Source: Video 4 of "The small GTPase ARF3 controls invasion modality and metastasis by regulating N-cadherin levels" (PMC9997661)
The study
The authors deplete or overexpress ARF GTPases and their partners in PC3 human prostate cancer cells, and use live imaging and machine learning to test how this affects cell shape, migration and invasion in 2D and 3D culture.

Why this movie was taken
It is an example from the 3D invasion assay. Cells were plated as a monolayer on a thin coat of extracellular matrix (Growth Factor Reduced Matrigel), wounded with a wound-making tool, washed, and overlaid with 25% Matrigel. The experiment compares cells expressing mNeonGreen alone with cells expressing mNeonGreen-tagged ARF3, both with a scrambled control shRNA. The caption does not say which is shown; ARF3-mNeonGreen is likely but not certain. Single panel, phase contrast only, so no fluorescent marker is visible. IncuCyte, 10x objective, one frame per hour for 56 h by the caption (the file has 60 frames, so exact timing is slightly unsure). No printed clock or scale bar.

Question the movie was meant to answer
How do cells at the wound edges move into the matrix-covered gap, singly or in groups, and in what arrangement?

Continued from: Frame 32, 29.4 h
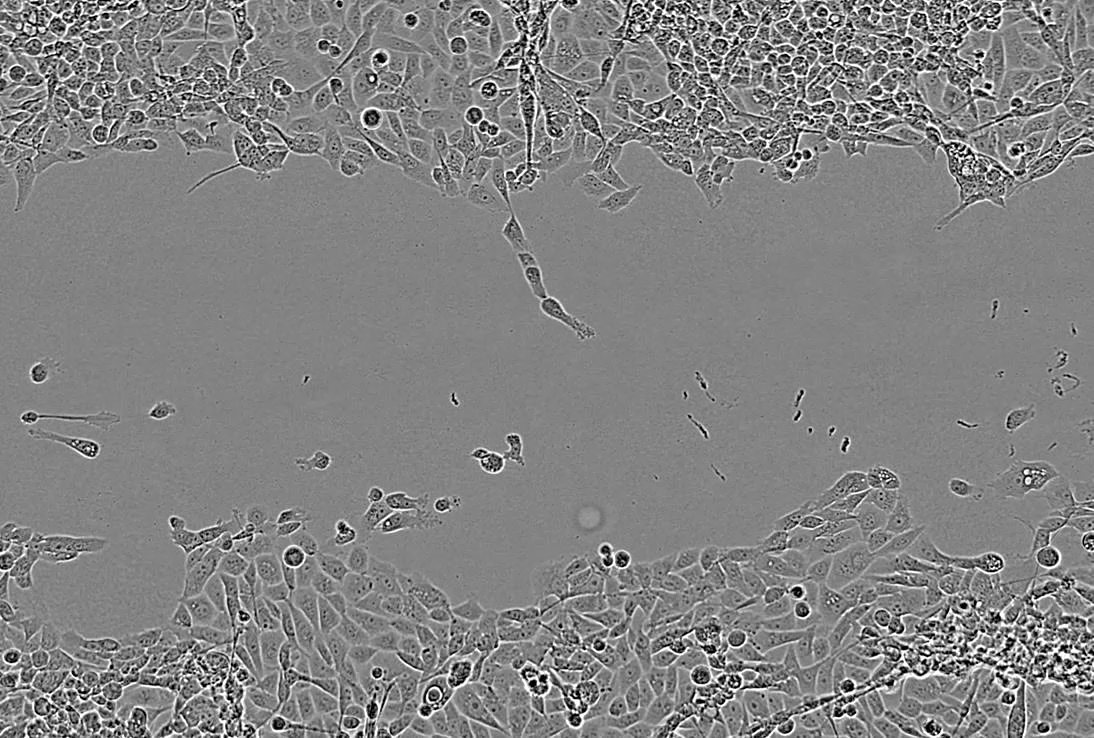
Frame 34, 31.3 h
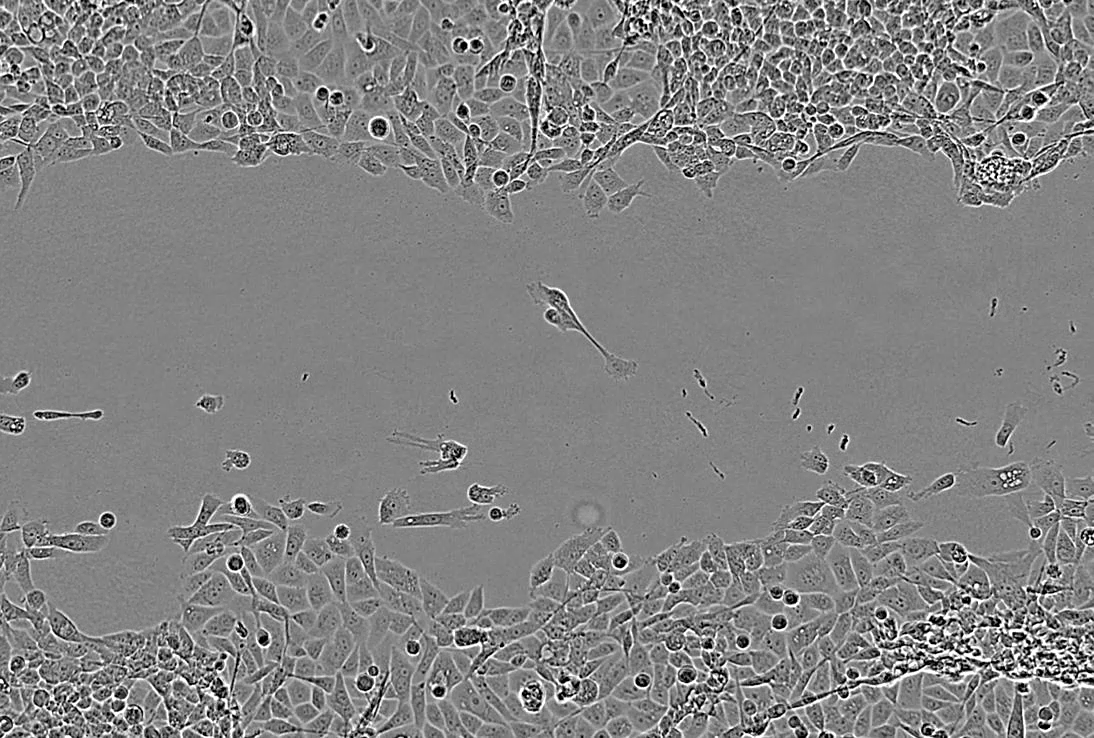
Invasion now shifts from joined chains toward released groups and single cells, as weak junctions fail. The upper chain's links held only briefly: by 30.4 h the leader and its nearest followers are free of the sheet, whose border cells remain behind. By 31.3 h the leader stretches ahead on a thin neck while the cell at the rear spreads back toward the sheet, so the group is probably being pulled by opposing protrusions. Elsewhere on this front, two long prongs retract.

On the lower sheet, the bulge sheds a cell that moves ahead alone, and two tip cells loosen behind it. The lobe-derived cluster is clearly detached and elongates along the gap. The third chain instead regains its link by 30.4 h, as an elongated cell spans the break back to the sheet.

Beyond the bulge, two stranded cells touch the large vacuole-rich cell at 30.4 h, then part. This fits contact inhibition of locomotion, and EphA-driven repulsion between prostate cancer cells is known [PMC4058079], though the two may have swapped identities. In mid-gap, the wanderer and the rounded, once-pronged cell form a tight cluster at 30.4 h. By 31.3 h several long prongs leave it, pointing back the way the vacuole-rich cell came. The overlapping bodies cannot be counted, so reversed polarity after contact and a division inside the cluster both remain possible.

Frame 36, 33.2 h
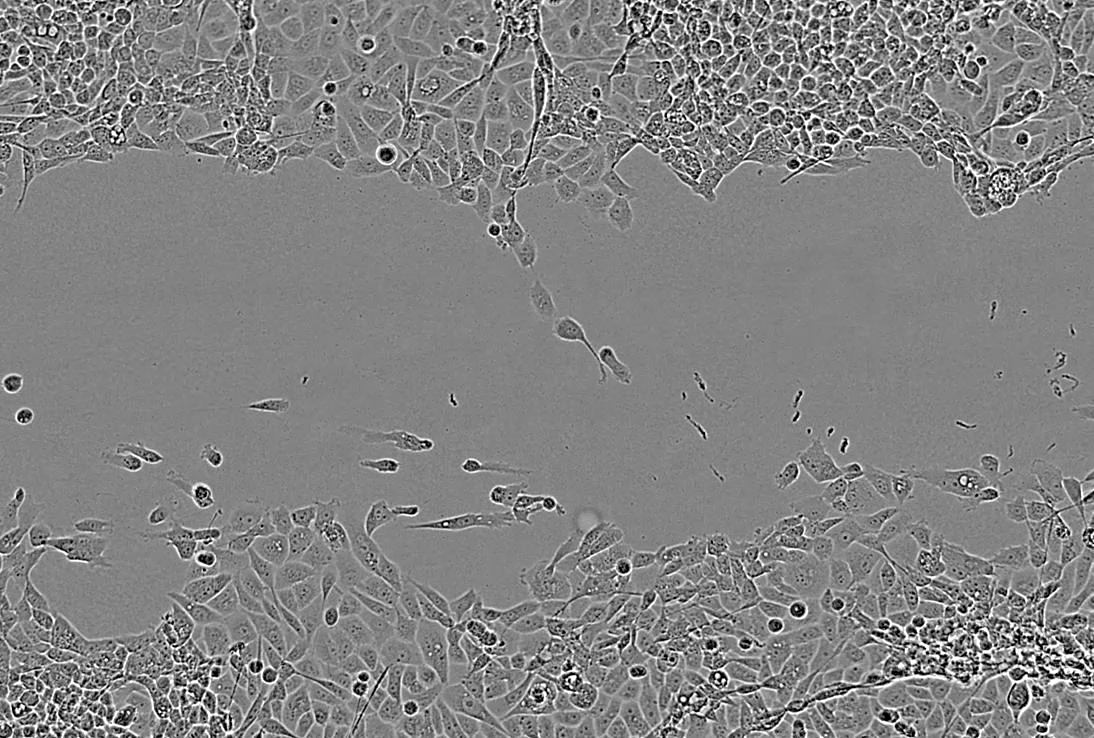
Leaders now pause while cells behind them rebuild the routes. On the upper front, the detached group's long neck shortens by 32.3 h, so stored tension probably reeled its ends together. The lead cell then re-extends with little net gain. New cells file out of the sheet toward the group's rear cell, which lags as the front pair moves on. A broken procession replaces the joined chain, consistent with followers using a shared path, though attraction to the cells ahead is possible.

On the lower sheet, the large vacuole-rich cell extends a lamella toward the bulge, and by 33.2 h they touch, bridging a cell-free pocket. A flat cell spreads a ragged edge at the bulge's tip, with the previously shed cell close beside it. The stranded cell above the vacuole-rich one compacts at 32.3 h; apparently the same cell contacts it an hour later.

In mid-gap, the many-pronged cluster resolves into three elongated cells by 32.3 h, one more than the two that met. The rounded vacuole-rich cell therefore probably divided while in contact, and the prongs belonged to overlapping cells that now separate in different directions.

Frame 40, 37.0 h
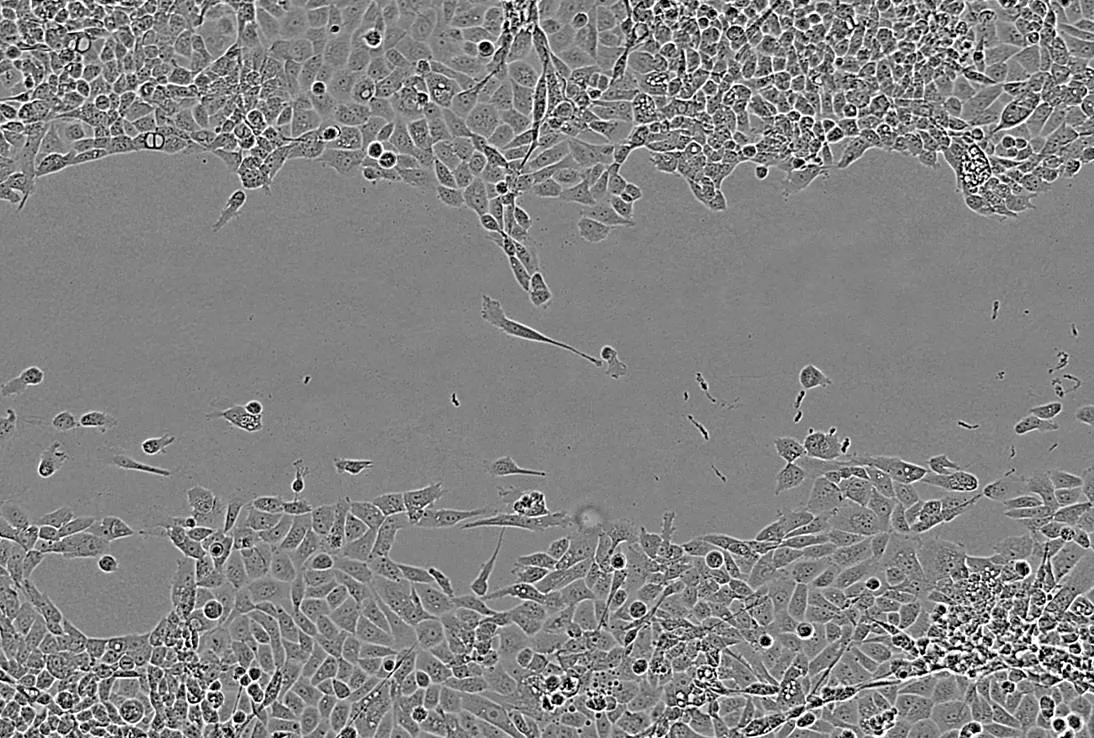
The lower sheet now advances largely by bridging, while the upper group comes apart. The upper leader breaks free by 34.2 h and migrates alone several cell lengths along mid-gap, gaining little depth. The cell behind it stretches and builds a broad lamella back toward its own sheet, trailing a thin tail, so its polarity has probably reversed. A small round cell appears at its flank by 35.1 h and at 36.1 h sits between it and the chain tip, almost closing the gap. By 37.0 h the gap is open again and a compact cell with a lamella lies at the reversed cell's tail, perhaps the same one. Followers meanwhile rebuild a joined chain from the sheet. Elsewhere on this front, another edge cell extends and detaches by 37.0 h.

On the lower sheet, the large vacuole-rich cell aligns along the bulge and integrates, while the shed cell is recaptured by 36.1 h. The detached lobe cluster's spindle cell rejoins the sheet, arching over a cell-free pocket, and elongated cells similarly bridge another bay. Junctions are therefore reversible: released cells can become links that close pockets sideways before the sheet fills them.

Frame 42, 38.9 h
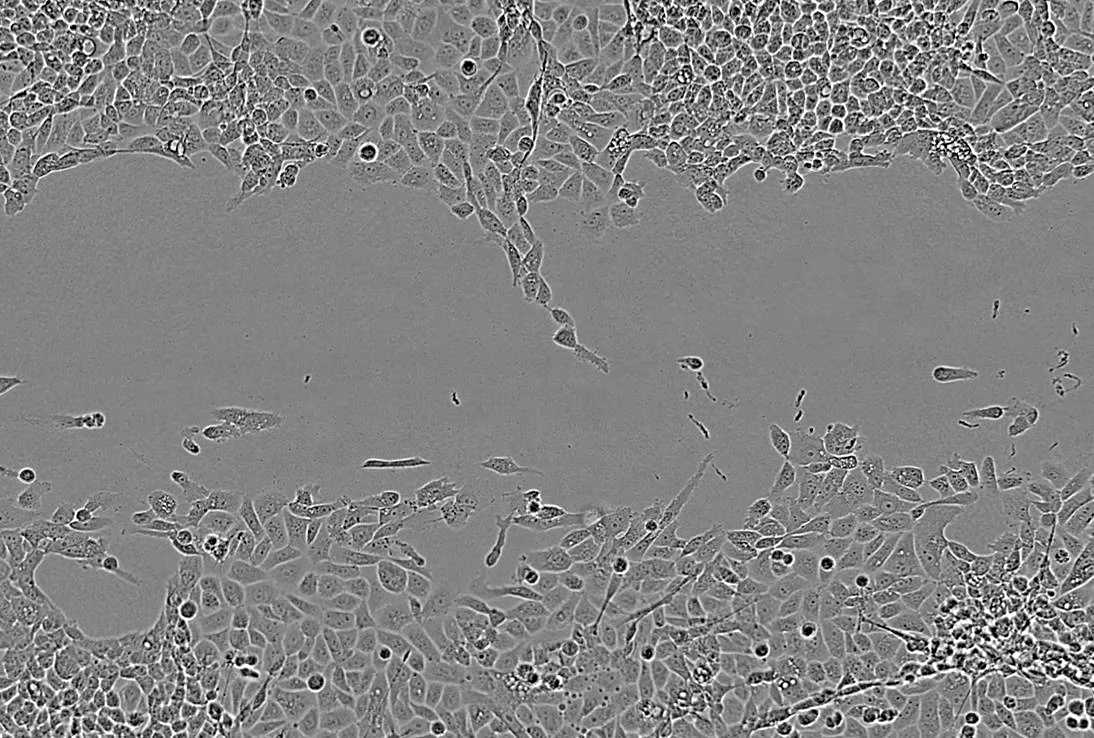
The upper chain repairs itself. By 38.0 h the reversed cell has lost its broad lamella and lies as a spindle beside the chain's tip, while the compact cell at its tail moves off along the gap. By 38.9 h followers have filed onward into a continuous or nearly continuous chain, and the front cell, probably that same spindle, points a ragged protrusion outward again. Its reversal was therefore brief, perhaps ended by contact with followers. Elsewhere, the edge cell that detached relinks by 38.0 h and is absorbed, while the released upper leader, apparently, keeps migrating along the gap.

The lower sheet gains a new leader, which stretches from a short ragged edge into a long protrusion, reaching far ahead within two hours. Near the outlying group, a thin bridge thickens with cells, and flat cells spread ragged lamellae into the pocket it encloses. Bridging can also fail: the central arch loses its link on one side and its bay reopens.

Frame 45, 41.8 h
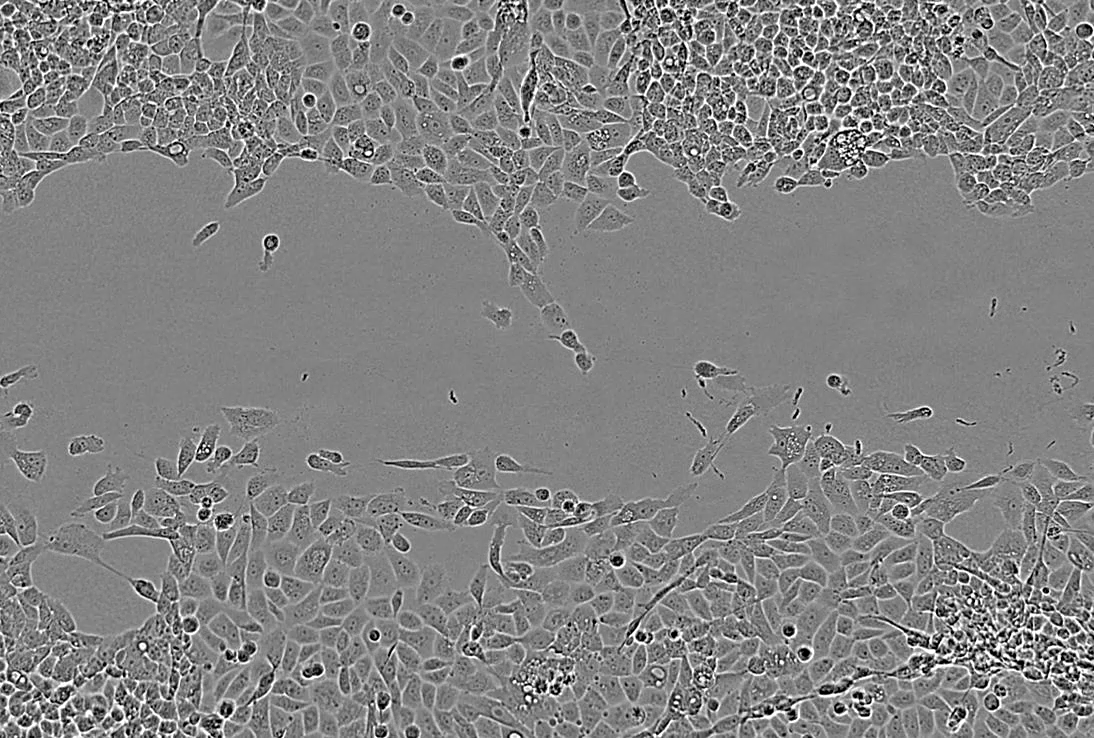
Leaders from opposite sheets now break away and converge in mid-gap. The upper chain's front cell separates by 39.9 h and meets a round mid-gap cell, which had moved toward it. Afterwards the round cell travels away along the gap while the leader, trailing a long tail, slows behind it. This fits contact inhibition of locomotion, though the cells could have swapped identities. The lower sheet's new leader also leaves, clear of the sheet by 40.8 h. By 41.8 h it appears as two cells in tandem, the front one spreading a broad lamella close to that of the upper leader; actual contact is uncertain.

The upper chain refills its tip with followers but gains no depth, and sheds another cell sideways. Elsewhere on this front, two edge cells escape singly.

The lower sheet recruits stranded spindle cells by reaching them. A cell reaching into its large bay contacts the opposite side by about 40.8 h and spans it, while the other pocket narrows, so bridging continues alongside release.

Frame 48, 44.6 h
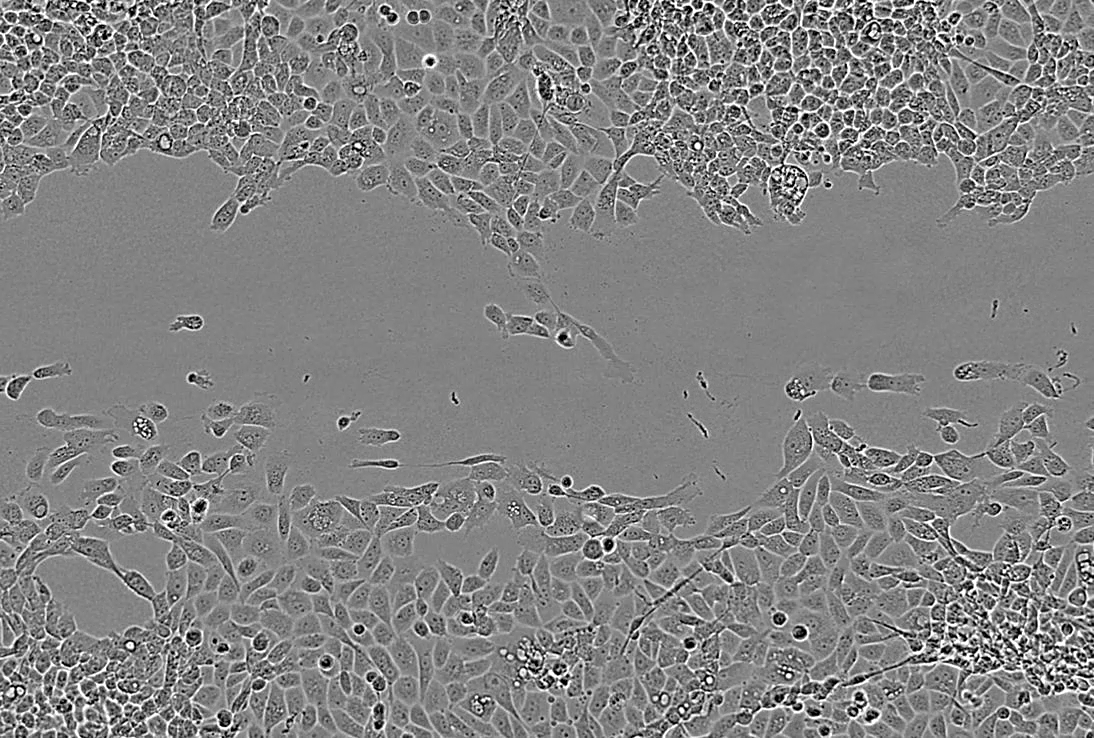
The released cells in mid-gap now migrate as a loose stream along the gap. By 44.6 h a file of separate or barely touching cells advances in one direction, most with a ragged lamella ahead and a rounded or vacuolated body behind, gaining distance but little depth. The lower pair's rear cell apparently lags near the sheet, then follows. Shared polarity could come from contact with neighbours or from a used matrix path; hourly frames leave individual identities uncertain.

The upper chain breaks and heals again. Its tip group is separate by 43.7 h, then nearly reconnects by 44.6 h while a new leader stretches far ahead and the sideways-shed cell rejoins, so the tip becomes a small forked cluster. Elsewhere on this front, one escapee is apparently recaptured, another travels on alone, and a large vacuolated body reaches the border.

In the lower sheet, the large bay's bridge withdraws by 42.7 h, then re-forms thicker by 44.6 h, while flat cells shrink the other pocket.

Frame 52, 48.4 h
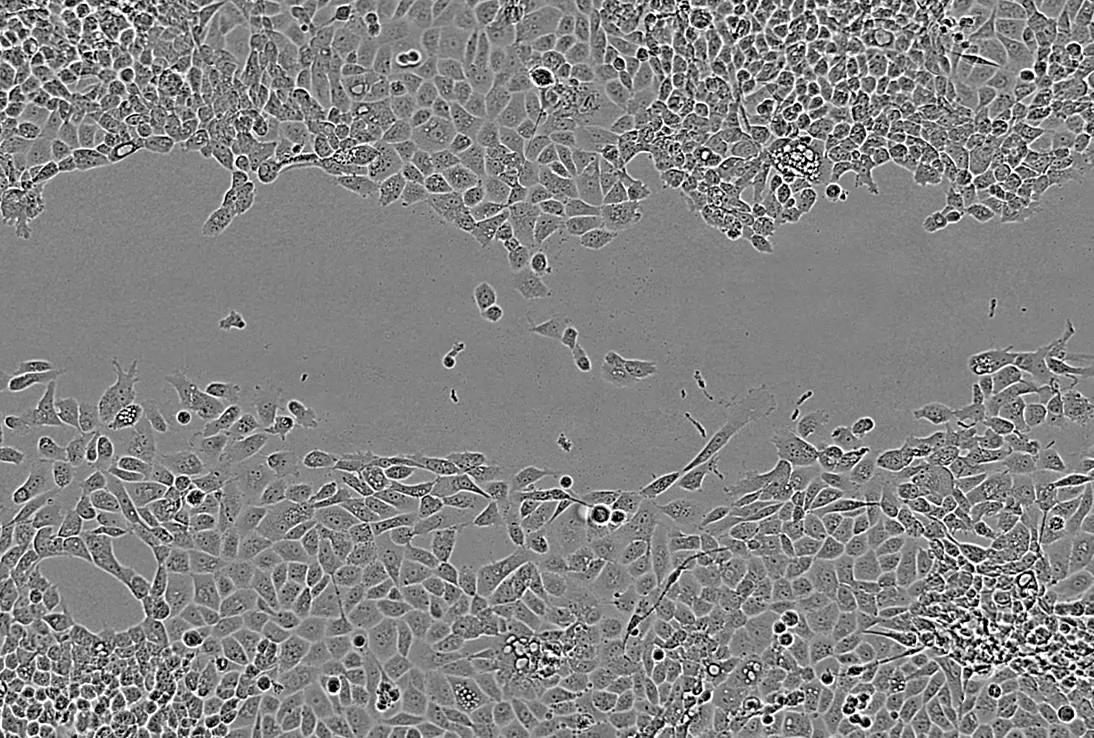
The mid-gap stream condenses back into a collective. Its trailing cells move along the gap and close up behind those ahead by 47.5 h, and by 48.4 h the vacuole-rich cell abuts a compact lobe linked to the lower sheet, where another cell sends out a long, ragged prong. The release seen earlier was therefore temporary: cells sharing a direction probably rebuilt junctions on meeting.

The upper chain does the opposite. Its side cells separate, line up into a near-continuous file at 46.5 h, then break apart into a pair, a short strand and a compact leader group by 48.4 h. The tip gains little, suggesting that weak links leave the front without coordinated pull. Elsewhere on this front, a cell isolated at 46.5 h apparently relinks.

In the lower sheet, a border cell becomes a leader within about 2 h. It lengthens obliquely and spreads a broad, probably actin-driven lamella, with spindle followers behind. Nearby, flat cells nearly close the smaller pocket, while the large bay stays open but enclosed.

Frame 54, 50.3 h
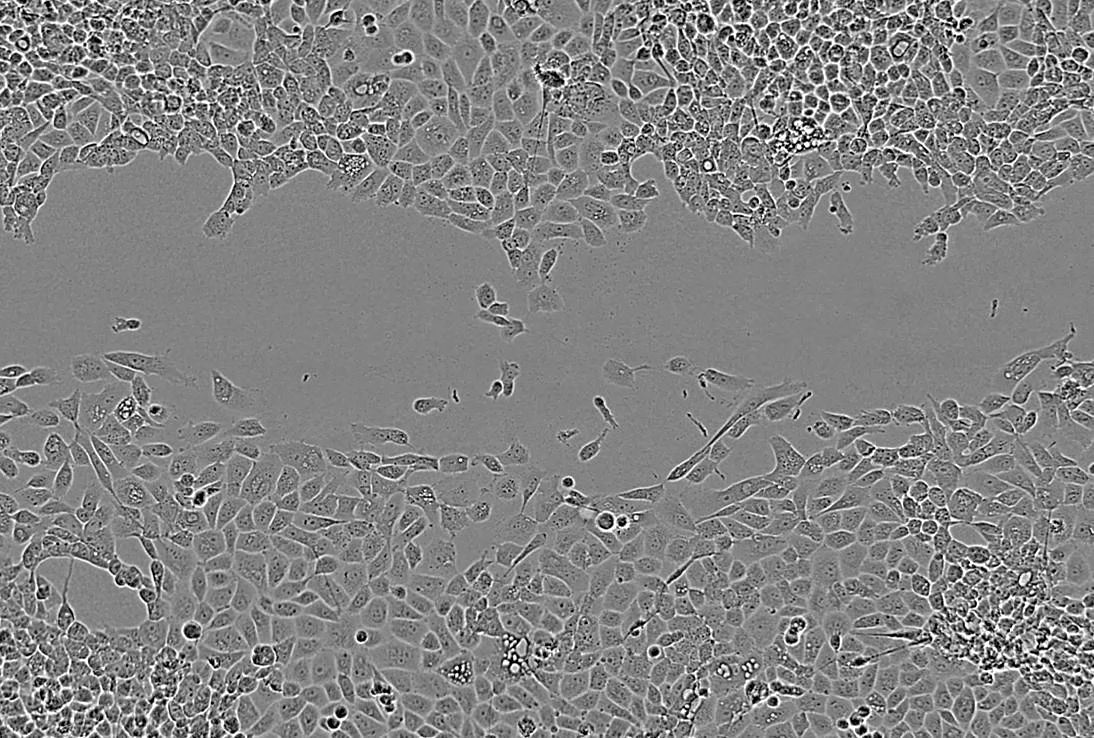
Opposite-sheet leaders now nearly meet, but they are organised differently. The lower leader has become collective: followers draw up beside it by 49.4 h, forming a bundle of parallel spindle cells whose ragged tip moves slightly forward by 50.3 h. The bundle's base stands clear of its own sheet at 49.4 h and touches or almost touches it again at 50.3 h, so the cells hold to one another better than to the sheet. Adhesion between their sides probably shares traction and keeps the bundle aligned.

The upper-derived group instead scatters into singles. One cell reaches close to that bundle by 50.3 h, without clear contact, while cells from the strand behind fall back and join the earlier pair. Loss of cohesion can thus reverse direction as well as release cells.

The condensed stream stays joined to its lobe, its vacuole-rich cell still attached and pulling outward on the long prong. At the sheet's opposite end, another lobe releases a spread cell by 49.4 h, and it and a neighbour carry broad lamellae at 50.3 h. Elsewhere on the upper front, a round cell respreads as an elongated, isolated cell with a ragged tip, and a small cluster pushes a leader out. In the lower sheet, rim cells narrow the large bay, and a thin process spans much of it.

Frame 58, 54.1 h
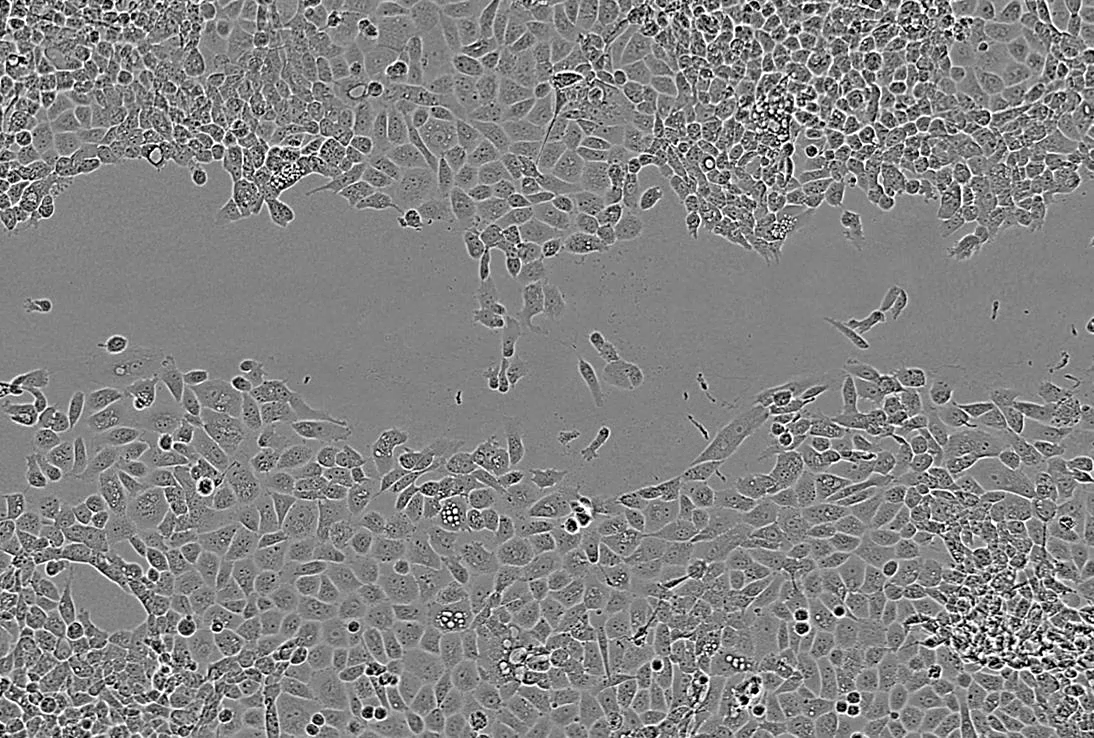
The two invading populations now begin to meet. From the lower sheet, a spindle cell stretches steeply into the matrix from 51.3 to 53.2 h. By 54.1 h it is apparently detached and touching or almost touching a pair of upper-front escapees in mid-gap, though hourly frames leave its identity uncertain. Elsewhere a cell from the scattered upper-derived file, spindle-shaped at 51.3 h, reaches the lower border and seems to join it by 54.1 h. Cells thus probably accept neighbours from either sheet, rather than always turning away on contact.

The upper chain reassembles from its scattered pieces into a forked, nearly continuous strand, so its dispersal was again reversible.

The lower bundle stops gaining depth: one large cell flattens along the edge while neighbours fill in alongside. Most of the former stream is similarly absorbed into a broader lobe, but its vacuole-rich cell stretches outward, pulls off by about 53.2 h and is out of view by 54.1 h. The smaller pocket all but closes and the large bay narrows but persists, showing that leading strands become collective front mainly by sideways filling.

